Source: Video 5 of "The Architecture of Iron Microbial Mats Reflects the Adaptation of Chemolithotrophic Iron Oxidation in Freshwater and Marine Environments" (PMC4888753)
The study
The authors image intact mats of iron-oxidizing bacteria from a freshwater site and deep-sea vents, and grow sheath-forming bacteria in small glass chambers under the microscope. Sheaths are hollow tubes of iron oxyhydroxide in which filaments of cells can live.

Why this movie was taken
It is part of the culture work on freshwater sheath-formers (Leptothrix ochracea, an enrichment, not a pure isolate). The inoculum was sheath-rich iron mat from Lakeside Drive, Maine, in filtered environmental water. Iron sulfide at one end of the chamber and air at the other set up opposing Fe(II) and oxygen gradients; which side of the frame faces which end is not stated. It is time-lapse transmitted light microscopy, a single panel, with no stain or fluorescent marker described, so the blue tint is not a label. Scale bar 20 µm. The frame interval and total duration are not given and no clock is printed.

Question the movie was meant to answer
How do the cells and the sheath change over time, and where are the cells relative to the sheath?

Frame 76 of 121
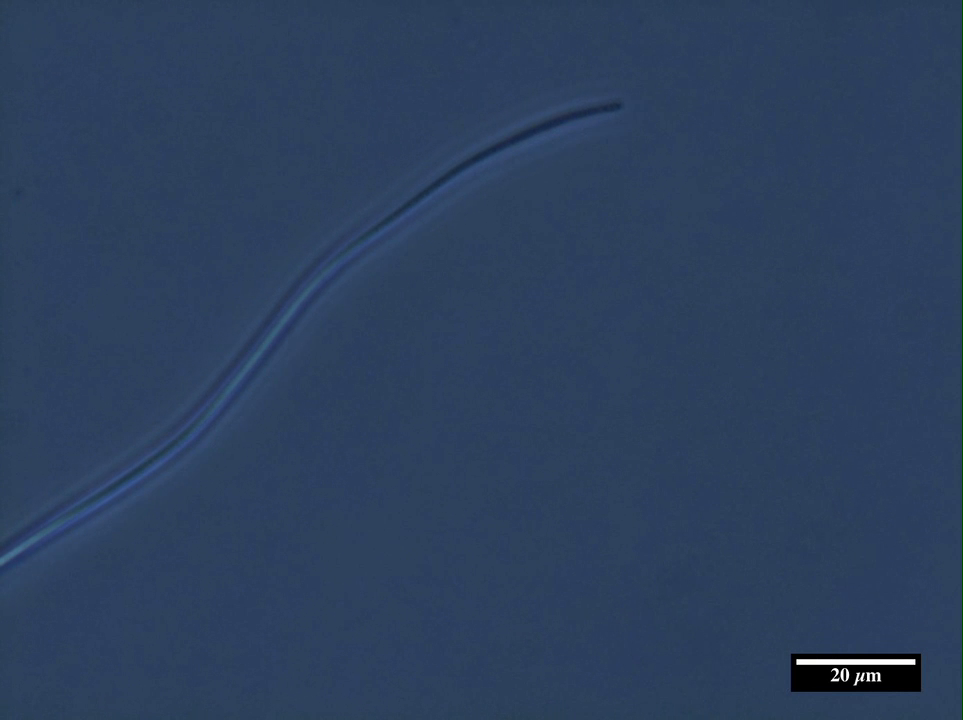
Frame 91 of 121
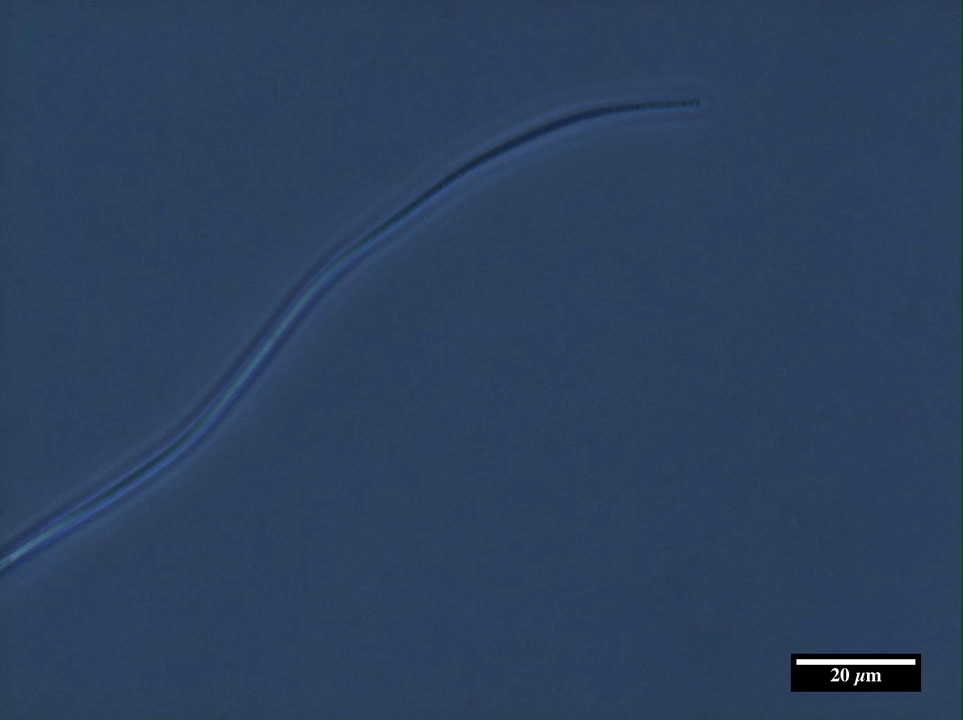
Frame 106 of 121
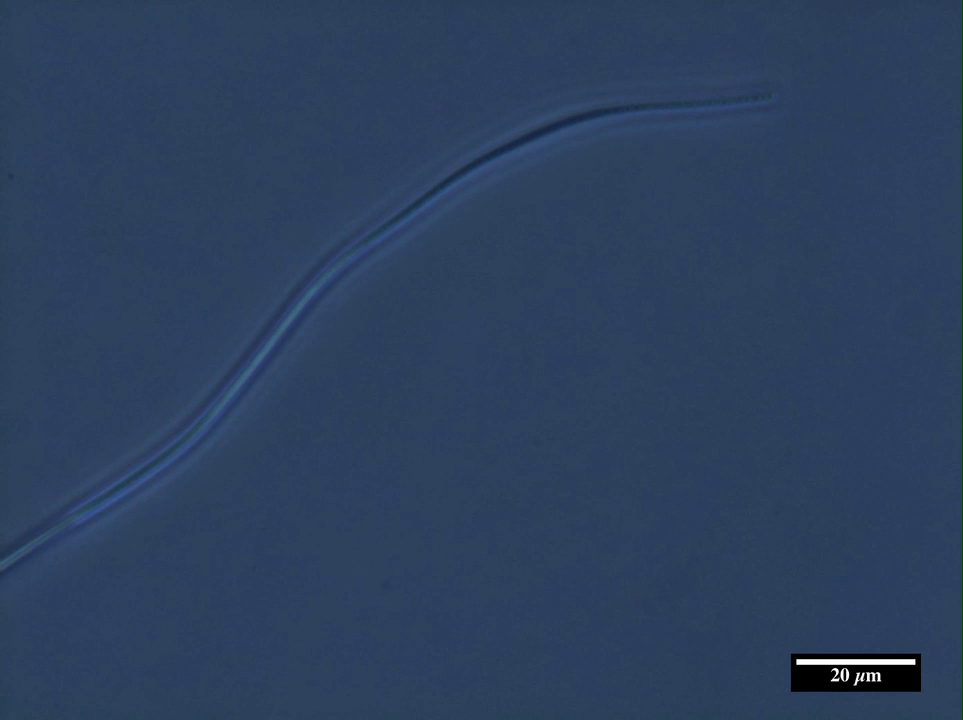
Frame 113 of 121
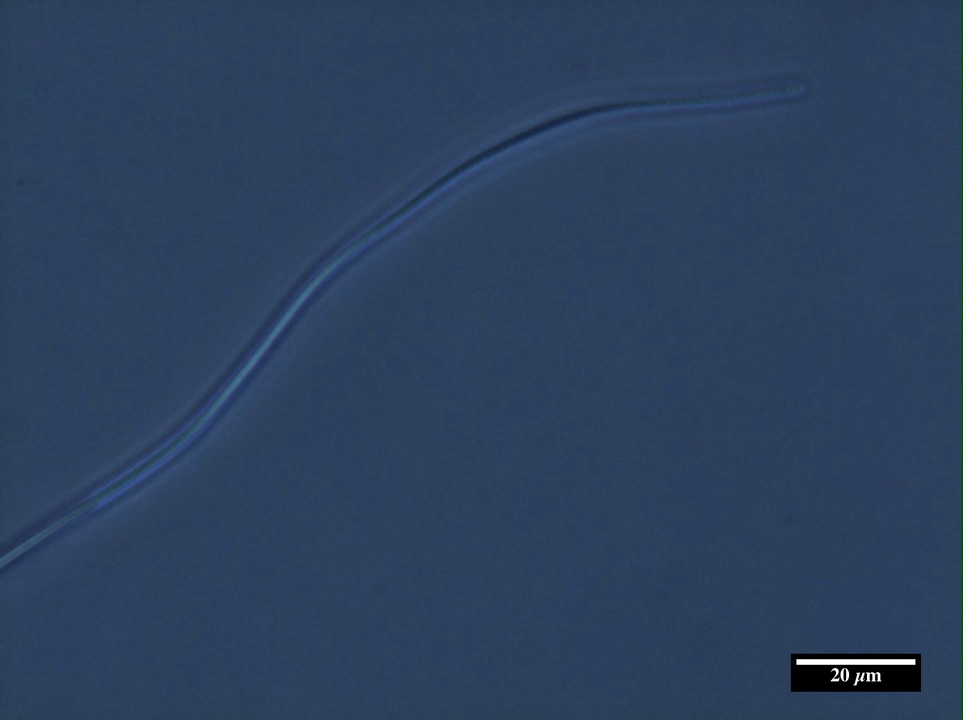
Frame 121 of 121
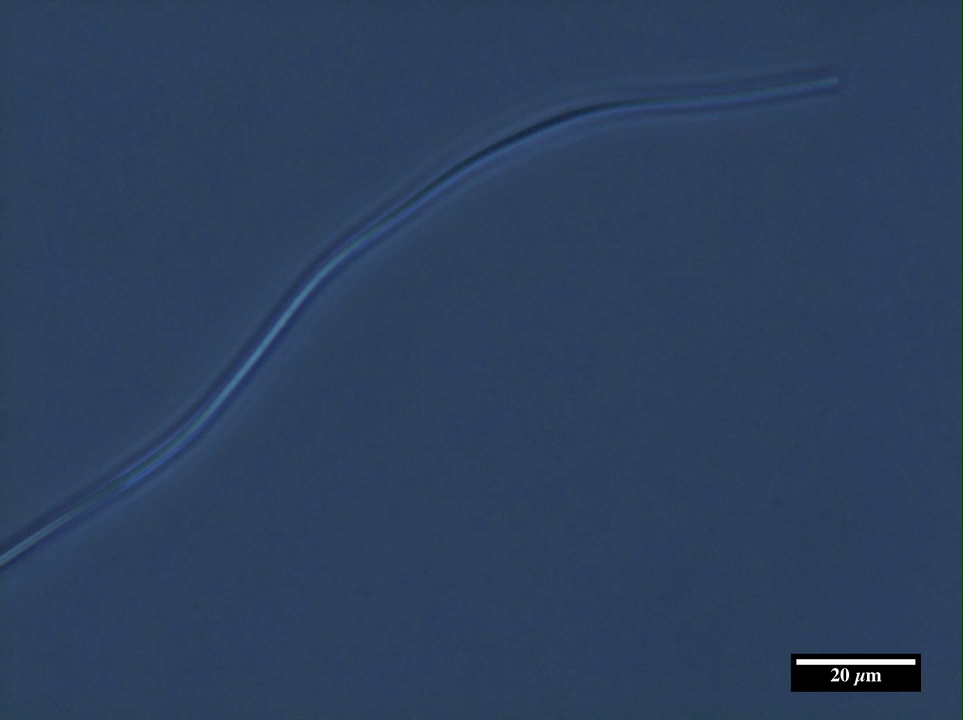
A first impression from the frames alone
A chain about 145 µm long travels as one unit and vacates its tube from behind. Seen: a broad-to-narrow boundary enters at about frame 91 and moves along the old path at roughly 0.7-0.8 µm per frame, the same rate as the tip and the internal markings, while the path stays fixed. The narrow strand behind it grows to about 24 µm. Inference: the sheath gets longer only because cells glide through it, so cells ride at the front and mineral is left behind. Both ends of one moving unit are in view together, so motion can be separated from growth: the front-to-rear length stays near 145 µm, and any elongation is below detection. Established knowledge: L. ochracea has been reported to move out of its sheath, so the behaviour itself is not new. The simultaneous front, middle and rear measurement is the valuable part.

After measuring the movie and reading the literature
Bacterial chain moves on, leaving its tube empty
In this movie one chain of iron bacteria about 145 µm long moves forward at the same speed at its front, middle and rear and leaves what looks like an empty mineral tube behind it, as the authors already say of this video.

Leptothrix ochracea lives as chains of cells inside iron-coated tubes, most of which are found empty. The question was whether the filament in Video 5 lengthens because it grows or because its cells move on. Two tests are missing: nothing was stained, so emptiness behind the boundary is inferred, and faint texture on the vacated tube could not show directly that the tube stands still.

The observation holds for the one filament filmed. A boundary enters from the older side at about frame 90 and advances at 4.62±0.03 pixels per frame, 0.78 µm. The free tip moves at 4.64±0.04 over the same frames. Markings between them move at 4.4-4.6 in all six windows measured late in the movie; the correlations are low but well above empty background. Earlier, near the rear, they are barely measurable. The tip-to-rear length is 145.4 µm with no trend over 21 frames. Behind the boundary the filled profile becomes two thin lines with about 60% of the earlier contrast, as expected of an empty tube. The bends stay in place while the tip advances about 97 µm, so the filament is not being pushed forward as a rigid whole.

Growth with a fixed rear is ruled out as the cause of the advance. Growth as such is not, because the frame interval is unknown. What drives the chain is not visible, and 'gliding' goes beyond the evidence.

The behaviour repeats in two of three other movies opened, one filament in each. In Video 4, the only one with both ends visible, front and rear move about 19 µm per frame and the length stays about 140 µm. In Video 6 the rear boundary and the bands just ahead of it move together within about 0.1 pixel per frame, but no moving bands are detected further along. Video 7 is too coarse.

The paper says this directly: cells 'rapidly left behind empty Fe oxyhydroxide coated sheath at the trailing end (Figure 9A, Videos 4-7)'. Figure 9A labels cells and empty sheath, and Figure 10 draws it. The Discussion proposes that sheath-making is a form of motility. Chains leaving their sheath were reported in 1978, as cited in a check, and a 2018 model couples sheath formation to movement, as cited in checks.

What is left as new is a measurement: matched speeds and a constant length in one chain. It agrees with the authors' account and does not change it. The similar lengths in two movies may be chance.

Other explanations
1) Growth at the tip or along the chain with a fixed rear: excluded for this filament; rear 4.62, tip 4.64 px/frame, markings 4.4-4.6. Under 1%.
2) Focus change: broad contrast bands do change with focus and stay in place, but the rear advances in a line with rms 0.8 px. About 1%. A deliberate focus change could not be tested.
3) The whole filament, tube included, sliding forward: against it, bends stay fixed while the tip moves about 97 µm; a free tube pushed as a body would carry its bends along. The direct test, texture on the emptied tube, was run and is not decisive: in Video 5 there is no clear peak once the mean is removed. In Video 6 texture behind the boundary peaks sharply at zero speed (r = 0.72-0.90), but a zero peak also appears there before emptying (r = 0.33-0.82), so a fixed image pattern could produce it; after mean removal one stretch still peaks at zero (r = 0.30) and the other does not (1.6 px/frame, r = 0.04). About 4%.
4) Cells dying in order from the rear: would not match the tip and marking speeds. Under 1%.
5) A gap, with more cells following: possible, since only about 24 µm behind the boundary is seen; it would not change the unit motion.

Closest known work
Nearest: PMC4888753 (source, opened): same movie, same conclusion; left over are only the three matched speeds and the 145 µm length.
PMC5037351 (opened): cites van Veen et al. 1978 that a chain of about 10 L. ochracea cells left its sheath at 1-2 µm/min and made new sheath; same behaviour, slower, shorter chain.
PMC13386937 (opened): summarises Vesenka et al. 2018, filaments of 10-20 cells moving while excreting iron-coated fibrils and trailing an empty tube. Vesenka 2018 was not available to open.
PMC11412304 (opened): sheath production may assist filament motility; abandoned sheaths shown.
PMC3060100 (opened): over 90% of sheaths empty.
PMC12078188 (opened): cites Vesenka on brittleness only.

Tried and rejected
First path trace left the filament near x = 80 px; replaced by a least-cost path. First rear detector was noisy late in the movie; replaced. Averaging edge sharpness over trial speeds gave a broad maximum, 4.0-5.0 px/frame, so it only loosely supports the fit. Bead spacing was not consistent between regions, so no cell count is given. Video 6 position steps near frames 42, 73 and 103 are probably missing frames; speeds were fitted between them. No such jump in the Video 5 tip. The texture test for a stationary empty tube was run and is not decisive.

